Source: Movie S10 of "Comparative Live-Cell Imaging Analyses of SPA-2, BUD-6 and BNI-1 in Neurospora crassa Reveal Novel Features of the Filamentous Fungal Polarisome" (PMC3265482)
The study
The authors follow fluorescently tagged versions of three putative polarisome proteins (a complex linked to polarized growth in yeast) through many developmental stages of this filamentous fungus, and compare where and when each appears. They also examine gene deletion mutants.

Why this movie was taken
It is part of the description of the formin BNI-1, a protein that promotes actin filament assembly, in young germlings. It shows a group of conidial germlings (germinating asexual spores). Germlings can put out conidial anastomosis tubes (CATs), short protrusions through which they can fuse with one another. The strain is a bni-1 deletion mutant complemented with BNI-1-GFP, expressed from the ccg-1 promoter. There is a single greyscale panel: brighter means more BNI-1-GFP. The printed clock runs from 0 to 9 min over 10 frames, so about 1 min apart. Scale bar 5 µm. The microscope used for this particular movie is not stated.

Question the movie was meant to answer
Where in the germlings is BNI-1-GFP found while neighbouring cells interact, and does its distribution change over time?

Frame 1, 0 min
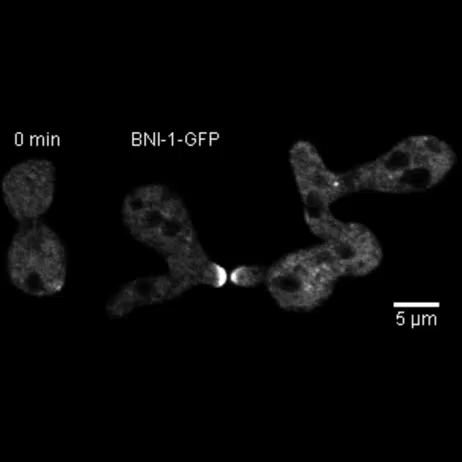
These are young Neurospora germlings, and two of them are about to meet tip to tip. Germlings attract each other with diffusible signals not yet identified, grow CATs toward one another, then adhere, dissolve the intervening walls and fuse, so that they share cytoplasm. Homing requires each tip to keep secretion focused on the side facing its partner. Formins such as BNI-1 nucleate and elongate actin filaments, which in other fungi serve as tracks for secretory vesicles. The movie asks whether BNI-1 marks these tips, and whether it stays, moves or disperses as the cells interact.

At present both facing tips are strongly polarized toward each other: BNI-1-GFP forms a crescent-shaped cap at each apex, with only about half a micrometre between them, so they have not visibly made contact. Elsewhere BNI-1-GFP is a dim cytoplasmic pool, excluded from round compartments that are probably vacuoles or nuclei; ccg-1-driven expression may enlarge this pool. The other visible tube ends lack such caps, so BNI-1 is concentrated at the interacting tips rather than at every tip, probably because those ends are not growing actively. A small spot sits where the upper-right germling joins its neighbour's tube, perhaps an older contact or fusion site.

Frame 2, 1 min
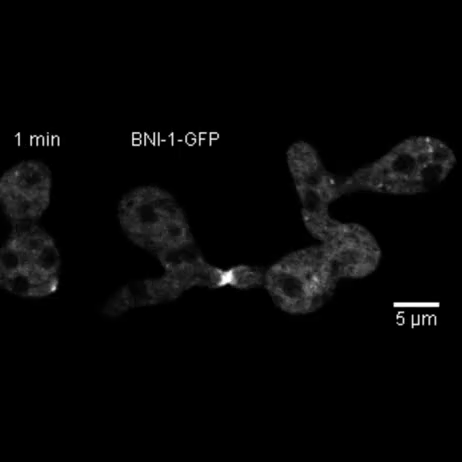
The two CATs have now met, and both keep BNI-1 focused where they touch. The half-micrometre gap has closed, and the two crescents have merged into one bright, hourglass-shaped patch narrower than the earlier left-hand cap. BNI-1 has therefore drawn in from the broad apical domes toward the contact zone. The right-hand tip advanced while its spore body stayed nearly still, so growth probably closed much of the gap, although slight movement of the left germling complicates the estimate.

Continued BNI-1 enrichment suggests that contact does not immediately switch off polarity. Local actin assembly could now direct secretion of adhesive and wall-remodelling material to the interface. Touching is not yet fusion: nothing here shows an open pore or cytoplasm passing between the cells.

In the far-left pair, a peripheral BNI-1 spot on the lower cell has brightened, possibly an emerging polarity site. The upper-right junction spot has dimmed, so it may be transient rather than a lasting fusion mark.

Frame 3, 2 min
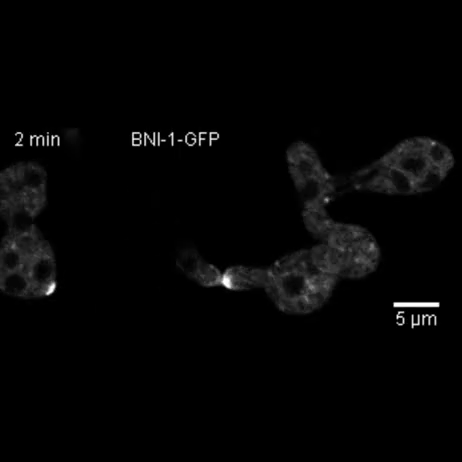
BNI-1 at the CAT contact has become lopsided. The right tip keeps a bright cap against the interface, while the left tip retains only a faint cortical rim and a weak signal at its apex. The left germling may be losing polarity first, but tilting could also take part of its cap out of focus. Its spore body has disappeared from view, while its CAT end remains and fades backward. The body has probably swung out of the focal plane; lysis is less likely because the remaining tip still holds cytoplasm. The tips still appear to touch despite this movement, which fits adhesion, but no open pore or cytoplasmic mixing is visible.

In the far-left pair, BNI-1 on the lower cell has grown from a spot into a bright, broader cortical cap. This strengthens the idea of a new polarity site, perhaps marking where a tube will emerge, although the cell has not yet bulged there.

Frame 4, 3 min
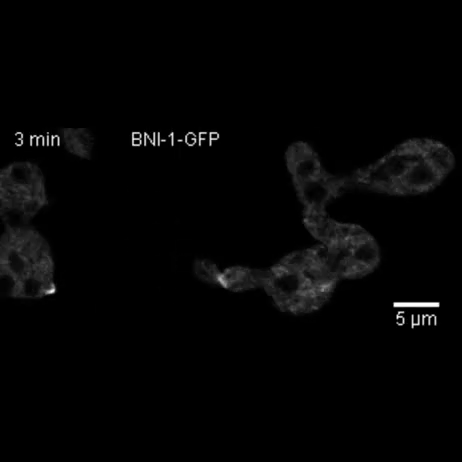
BNI-1 is thinning out at the CAT contact. The thick cap in the right tip has shrunk to a dimmer, slanted band lying along the interface, while its cytoplasmic pool looks about as bright as before, so general bleaching is a poor explanation. The formin may be leaving the cortex as apical growth stops, with the remainder concentrated where the walls press together. A focus change probably contributes, because vacuole-like profiles have altered in several cells and the far-left cap has also shrunk. The left CAT shows an even shorter segment, consistent with that germling tilting away while still attached. The band still separates the two tips, and no pore is evident.

The far-left cell keeps its BNI-1 at the same corner, supporting a persistent polarity site, but still without an obvious tube. The upper-right junction spot has gone, while a diffuse brighter patch has appeared at the right germling's margin near its neighbour; one frame cannot tell whether this is a new cortical site.

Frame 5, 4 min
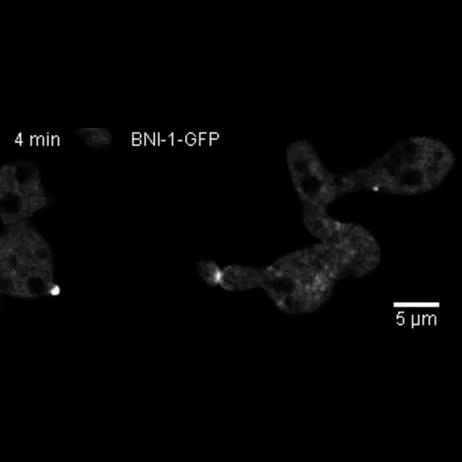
BNI-1 is again tightly focused where the two CATs touch, so the pair is still polarized at its interface three minutes after contact. The dim, slanted band has become a brighter, short bar across the narrow neck between the tips, while the rest of the right apex has little cortical signal. This weakens my earlier suggestion that BNI-1 was leaving as growth stopped; tilt or focus probably caused part of that dip. The formin may now be supporting local actin assembly for wall remodelling, but which cell's membrane holds it cannot be resolved, and no pore is visible.

In the far-left cell, BNI-1 has condensed into a very bright knob projecting nearly 1 µm beyond a nearly stationary cell margin. This is the first clear outgrowth there, probably an emerging CAT or germ tube. Its upper neighbour also bulges slightly on the same side, but with no BNI-1 focus.

The patch in the right germling remains diffuse and grainy, without becoming a cap. A small BNI-1 spot has appeared on the margin of the neck where the middle tube joins this germling, and another pinpoint on the upper-right germling's margin; either could be transient.

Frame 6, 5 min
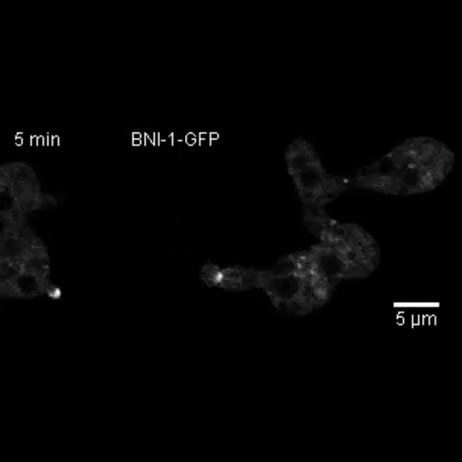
BNI-1 stays concentrated where the two CATs touch, four minutes after contact, so polarity at the interface is outlasting growth toward the partner. The short bar is now a compact spot with a faint extension, and the left tip still shows a dim rim of cytoplasm beyond it. Local actin assembly there could be supporting wall remodelling, but no pore is evident.

The far-left cell keeps its bright BNI-1 at the tip of its knob. The knob stands out farther mainly because the cell's outline has receded, so I cannot count this as growth. Its upper neighbour's capless bulge has become a short protrusion, either by growth or by coming further into focus.

In the right germling, a large compartment excluding BNI-1, probably a vacuole, has come into view and the grainy signal has broken into puncta. These look internal rather than cortical, weakening the idea of a new polarity site. At the neck where the middle tube joins this germling, a BNI-1 spot still sits on the same margin, so it is more than a one-frame flicker. The upper-right marginal pinpoint has vanished, and another now sits near that germling's junction with the tube, where an earlier spot faded; whether it moved or reappeared is unclear.

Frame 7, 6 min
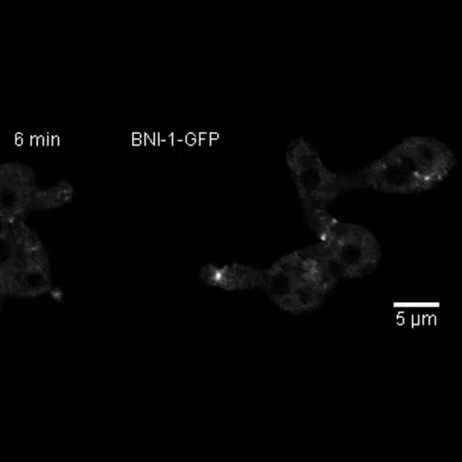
BNI-1 still holds its focus at the CAT contact five minutes after touching. It is now a compact spot between two dim tips, so the interface remains polarized, but no pore is visible.

At the neck where the middle tube meets the right germling, a bright BNI-1 spot has appeared on one margin, opposite the spot seen there in the last two frames, with faint puncta between them. The pair, about 2.4 µm apart, could be an optical section through a cortical ring. In Neurospora hyphae, BNI-1 arrives at a septation site as a broad band and condenses into a sharp ring before the membrane grows inward (PMC4011870), so a septum is possible. Two separate cortical spots at an older contact site would look the same.

In the far-left pair, the lower cell's knob has lost most of its signal, while its neighbour's protrusion now reaches almost 2 µm farther, with faint BNI-1 puncta at its rounded tip but no strong cap. Vacuole-like profiles have shifted as well, so changing focus may explain much of both changes. The right germling's puncta have blurred into a patch, consistent with internal, mobile material. In the upper-right germling, a row of bright BNI-1 puncta has appeared among the vacuole-like compartments, away from any tip.

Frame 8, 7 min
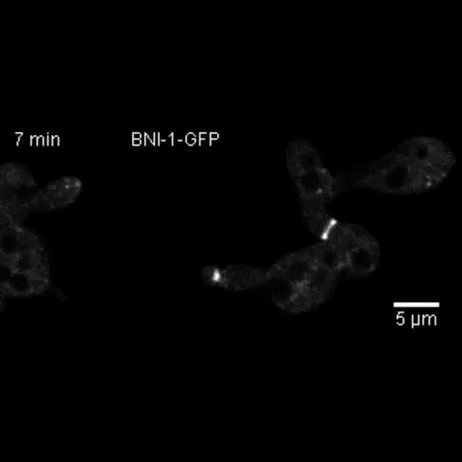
BNI-1 now forms a continuous band across the neck where the middle tube joins the right germling, a minute after only two marginal spots and faint puncta were seen there. The two spots remain, now brighter and joined by a thinner line. A cortical ring seen partly edge-on would look like this, brightest at its sides. A septal ring is now the leading explanation, and weakens the alternative of an old fusion or contact site; the marginal spots of the last few minutes were probably early recruitment. In Neurospora hyphae an actin tangle assembles at the site before BNI-1 arrives, and BNI-1's timing suggests it helps mature the contractile ring rather than start it (PMC4011870); actin is not labelled here. The spots' centres have drawn from about 2.4 to 1.8 µm apart, but the band's full length, about 2.5 µm, has hardly changed, so constriction cannot yet be claimed, and no septal wall is visible.

BNI-1 persists at the CAT contact as a short, bright bar, with no visible pore, so the two structures coexist.

In the far-left pair, the upper protrusion looks longer and keeps puncta at its tip; growth is possible, but its greater width suggests focus contributes. The lower knob has almost vanished.

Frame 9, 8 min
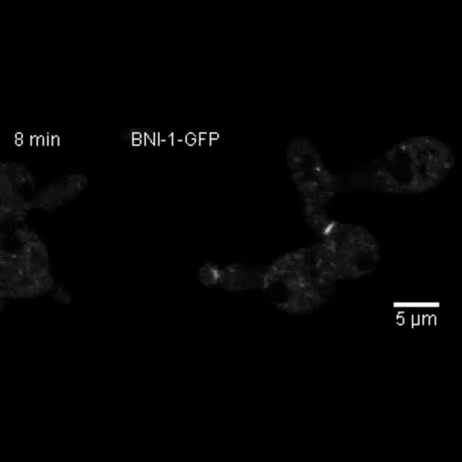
The BNI-1 band at the neck between the middle tube and the right germling has shortened from about 2.5 µm to 1.4 µm, with both ends drawn inward and the bright marginal spots replaced by a more even bar. This is what a closing ring would show: in Neurospora hyphae the BNI-1 ring follows the advancing edge of the ingrowing membrane (PMC4011870). But vacuole-like profiles have changed again, and a section nearer the top or bottom of an unchanged ring would also give a shorter, uniform line. Constriction is therefore likely, not proven, and no septal wall is visible.

At the CAT contact, BNI-1 has dimmed to a thin, slightly curved band beside the left tip, whose rounded cytoplasm is clearer. BNI-1 may be leaving, but an earlier dip recovered; no pore is evident.

In the far-left pair, the lower cell's knob is visible again without a bright cap, so its near-disappearance was probably due to focus. It now reaches about 2.5 µm beyond the cell margin, farther than when it carried its cap, so the outgrowth has probably lengthened although BNI-1 is no longer concentrated there in this section. The upper protrusion's tip has edged outward by about half a micrometre, while losing most of its puncta.

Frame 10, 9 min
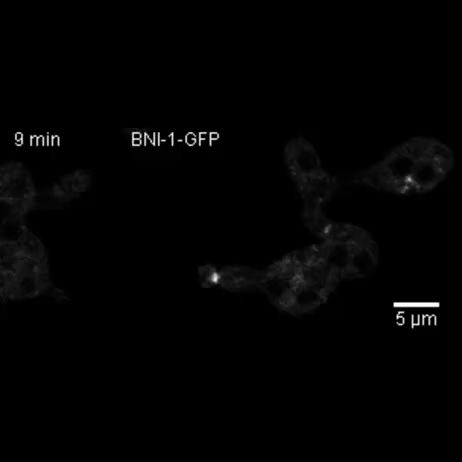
The BNI-1 band at the neck has shortened again, from about 1.4 to roughly 1 µm, and dimmed. Its outer end drew in more than its inner end, leaving the bar well short of the neck's margins. A progressive decrease over three frames strengthens the case for a constricting septal ring. The dimming would fit BNI-1 leaving as the ring closes, since in Neurospora hyphae the ring disappears at the end of septation (PMC4011870). Vacuole-like profiles have shifted again, so focus may contribute, and no septal wall is visible.

At the CAT contact, BNI-1 has returned as a bright, compact spot, so its fading at 8 min was not lasting departure. Polarity at the interface has outlasted contact by eight minutes, but without evidence of a pore or cytoplasmic mixing, fusion remains undemonstrated. In the study's SPA-2-GFP movie, the contact signal lasted about 16 minutes before it split and faded, so this pair may simply not have fused yet.

In the upper-right germling, bright BNI-1 puncta cluster between the vacuole-like compartments and the nearby margin. Similar puncta lay elsewhere in this cell at 6 min and had dispersed by 8 min, which favours mobile internal material over a new polarity site. The far-left protrusions still lack strong caps, and their tips have hardly moved, leaving sustained growth there unproven.

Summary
Germlings that home toward each other focus growth at their facing tips. The formin BNI-1 probably builds actin there to guide secretion. At 0 min, BNI-1 capped both facing CAT tips. By 1 min they had met, and the caps merged at the contact. From 2 min the signal was lopsided, and the left germling's body had left view, probably by tilting. BNI-1 then varied between band, bar and spot, dipping at 3 and 8 min but recovering. At 9 min it was still bright at the interface although the cytoplasmic pool had dimmed to about a third, probably partly through bleaching. No pore or cytoplasmic mixing was visible.

In the far-left pair, a cortical BNI-1 spot present from 0 min became a cap by 2 min and tipped a small knob at 4–5 min; the knob then lost its cap but was longer, about 2.5 µm, by 8 min. Its neighbour put out a longer protrusion without a strong cap. At a neck beside the right germling, a marginal spot from 4 min became two at 6 min and a 2.5 µm band at 7 min, which shortened to about 1 µm by 9 min, most likely a constricting septal ring.

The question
BNI-1-GFP is found as apical crescents on the facing CAT tips (0 min), then at their contact from 1 to 9 min, above a dim cytoplasmic pool. It also appears at a cortical site that forms a knob (0–6 min) and in a probable septal ring (4–9 min). Its distribution clearly changes, from two broad caps covering about 3 µm² to one focus of about 0.6 µm² at the contact, while the other sites come and go. The movie answers location and change clearly for this pair, but only partly for the interaction as a whole: fusion is not demonstrated, focus shifts blur the timing, and overexpression may enlarge the cytoplasmic pool. In the study's SPA-2-GFP movie the contact signal lasted about 16 minutes, so nine minutes may be too short to see fusion.

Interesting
1. A likely septal ring gathered BNI-1 over about three minutes, closing into a band in the last one, while BNI-1 stayed at the CAT contact. One germling network may therefore supply both sites, and septation might isolate a fusing compartment. BNI-1 rings are known at Neurospora septa (PMC4011870), so the ring is likely; a causal link is speculative. Test: image z-stacks with Lifeact and a wall dye, comparing septation in contacting and solitary germlings.

2. After contact, BNI-1 became unequal between partners (2 min), then held a focus for minutes. The partners may lose polarity at different times, or the left tip may have tilted. Confidence is low. Test: pair differently tagged BNI-1 strains in 3D, with a cytoplasmic marker in one partner to time fusion.

3. In the far-left cell, a BNI-1 spot was present about four minutes before a clear bulge, and the knob later lost its cap yet appeared longer, while its neighbour's protrusion extended with only tip puncta. BNI-1 may mark an outgrowth site early and be needed there less strongly, or only intermittently, once the tube has emerged; alternatively, the caps lay out of focus. The order is fairly sure, the later loss is not. Test: track many sites in 3D with native-level BNI-1-GFP, and locally inhibit actin.

